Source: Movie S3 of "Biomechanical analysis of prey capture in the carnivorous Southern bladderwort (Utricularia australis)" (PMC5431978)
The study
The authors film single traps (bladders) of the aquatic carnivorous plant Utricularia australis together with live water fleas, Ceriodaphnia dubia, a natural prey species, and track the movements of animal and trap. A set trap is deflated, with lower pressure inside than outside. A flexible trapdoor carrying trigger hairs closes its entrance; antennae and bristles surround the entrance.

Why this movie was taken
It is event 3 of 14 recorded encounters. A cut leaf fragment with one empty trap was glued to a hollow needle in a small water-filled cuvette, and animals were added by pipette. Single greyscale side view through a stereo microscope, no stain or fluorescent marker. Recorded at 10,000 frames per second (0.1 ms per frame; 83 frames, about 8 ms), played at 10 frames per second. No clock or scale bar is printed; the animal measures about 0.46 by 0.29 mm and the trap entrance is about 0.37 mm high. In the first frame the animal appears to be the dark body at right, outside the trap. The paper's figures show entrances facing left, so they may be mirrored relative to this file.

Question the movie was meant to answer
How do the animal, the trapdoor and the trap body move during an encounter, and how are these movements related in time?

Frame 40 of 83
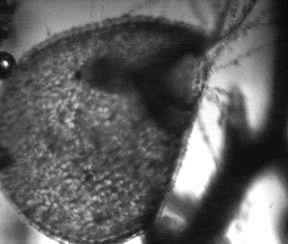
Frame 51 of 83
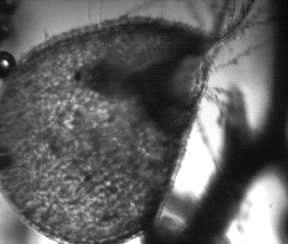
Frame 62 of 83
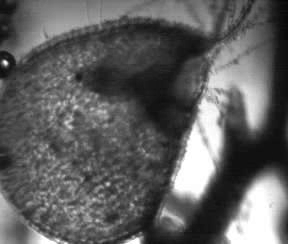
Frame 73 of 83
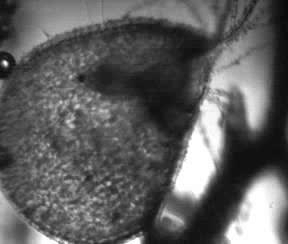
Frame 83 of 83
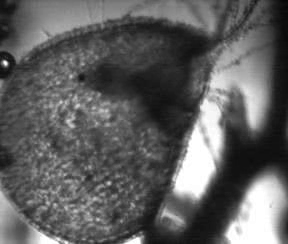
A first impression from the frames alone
The door returns slowly from its upper part downward, then finishes with a quick outward step. The margin retreats gradually from about frame 43, upper part first. Around frames 64-68 its middle and lower parts cross the remaining depth within a few frames and leave a narrow band. The acceleration at the end suggests that closure, like opening, includes an elastic instability: a slow unfolding followed by a snap back to outward curvature. This would differ from passive swinging with the fading flow. The free edge is not seen, so identifying the margin as door tissue remains an inference.

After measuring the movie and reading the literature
Bladderwort trapdoor creeps back, then finishes fast
In this one filmed capture, the edge taken to be the bladderwort's door creeps back for about two milliseconds and then covers its last stretch up to seven times faster, in under half a millisecond, upper part first; whether an elastic snap causes this is untested.

What is untested comes first: no pressure, flow or door section is available, no smoothly accelerating closure was fitted, and the step was tracked in only one event. The elastic snap is therefore an inference.

A bladderwort trap is shut by a thin, outward-bulging door that flips inward when touched and then swings open. The reader noticed that in event 3 the door seems to return slowly, top first, and then finish with a quick outward step.

The movement is real. Measured from the entrance rim, the inner margin of the pale dome retreats at about 0.37 pixels per frame in frames 45-60, speeds up to 2.6 at frames 65-66, and stops by frame 68. A slow-fast-stop description fits far better than one speed or an exponential decay. The upper margin moves during the slow phase while the lowest part stays still; in the step the half-way point passes from top to bottom in about 0.23 ms at all three thresholds. It is not on a compression keyframe, and control regions and focus are steady. The same tracker detects the inward buckling at frames 15-18, which also makes it very probable that the margin is the door, though its free edge is hidden.

By eye, a distinct late step appears in 2 of 5 other movies (events 5 and 10), partly in event 2, and not in events 1 and 9; upper-before-lower order is visible in 3 of 5. It is not shown to be general.

The favoured explanation is slow return followed by recovery of outward curvature. Several measurements do not favour a clean snap: speed ramps up from about frame 61, the rim starts forward around the step, and the door does not return to its set depth. The last is expected of a relaxed door. Fading inflow that lets the door close faster remains a serious rival.

The idea itself is published. The source paper says the door re-closes by an inverted sequence and regains its convex shape, but gives one re-closure duration per event and plots prey, not door, motion. An earlier review, PMC4717191, names unbuckling as part of closing. What is left as new is the two-speed course and its order in one tracked event, provided the unopened 2011 door-mechanics papers do not show it. Tracking all 14 events, with flow measured, would decide between snap and flow.

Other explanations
1. Flow-controlled closure without a bistable flip, about 30%: the door closes faster once inflow falls or the narrowing gap draws it to its seat. For: gradual ramp over frames 61-65; rim, still for about 2 ms, moves forward around the step; CE09 and CE01 close in one more continuous swing. Against: the lowest margin is almost motionless before the step. Flow not measured; not excluded.
2. Passive swing at constant or exponentially decaying speed: about 3% in CE03; both fits far worse.
3. Throat wall, animal shadow, focus or codec change: about 7%. The eye moves only about 2 px in frames 44-83, sharpness is steady and the step is not on a keyframe; but the free edge is hidden.
4. Whole-trap recoil mistaken for door motion: rejected as main cause; depth is measured from the rim, which moves about 0.5 px in frames 63-67 while the margin moves about 8 px.

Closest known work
Nearest, opened: PMC4717191 (passages read), review of U. vulgaris-type traps. Same: the door 'recloses by regaining its original curvature (unbuckling...)' in 0.5-300 ms, driven by its own reset force once this exceeds suction flow; closing often much slower than opening; the relaxed door rests closer to the outer border than when set. Left as new: the two-speed course and upper-to-lower timing, in one tracked event.
PMC5608911 (passages read): 19 species; in U. gibba the door 'resets and regains its initial curvature'; one closure duration per species; no within-closure course in passages read.
PMC3103537 (passages read): spontaneous firing as buckling valve; closure only mentioned.
PMC5431978: source paper, above.
PMC9353449 (search opening only, not opened): Venus flytrap reopening can be smooth bending then a much faster snap-through; similar pattern, different plant and movement.
Vincent 2011 and Joyeux 2011 door-mechanics papers are cited in PMC4717191 but were not opened; their closing traces are unchecked and could remove what is left as new.

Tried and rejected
Codec keyframe, focus and brightness change: rejected. Whole-trap movement: removed by measuring from the rim. Single-speed and exponential closure: rejected for CE03. A late step in every event: not supported, not separable in CE01 and CE09. Not done: fits in the other movies (door contrast differs, and the call budget is spent), fit of a smoothly accelerating curve, flow or pressure. Tracking in frames 25-33 discarded because the animal hides the margin.

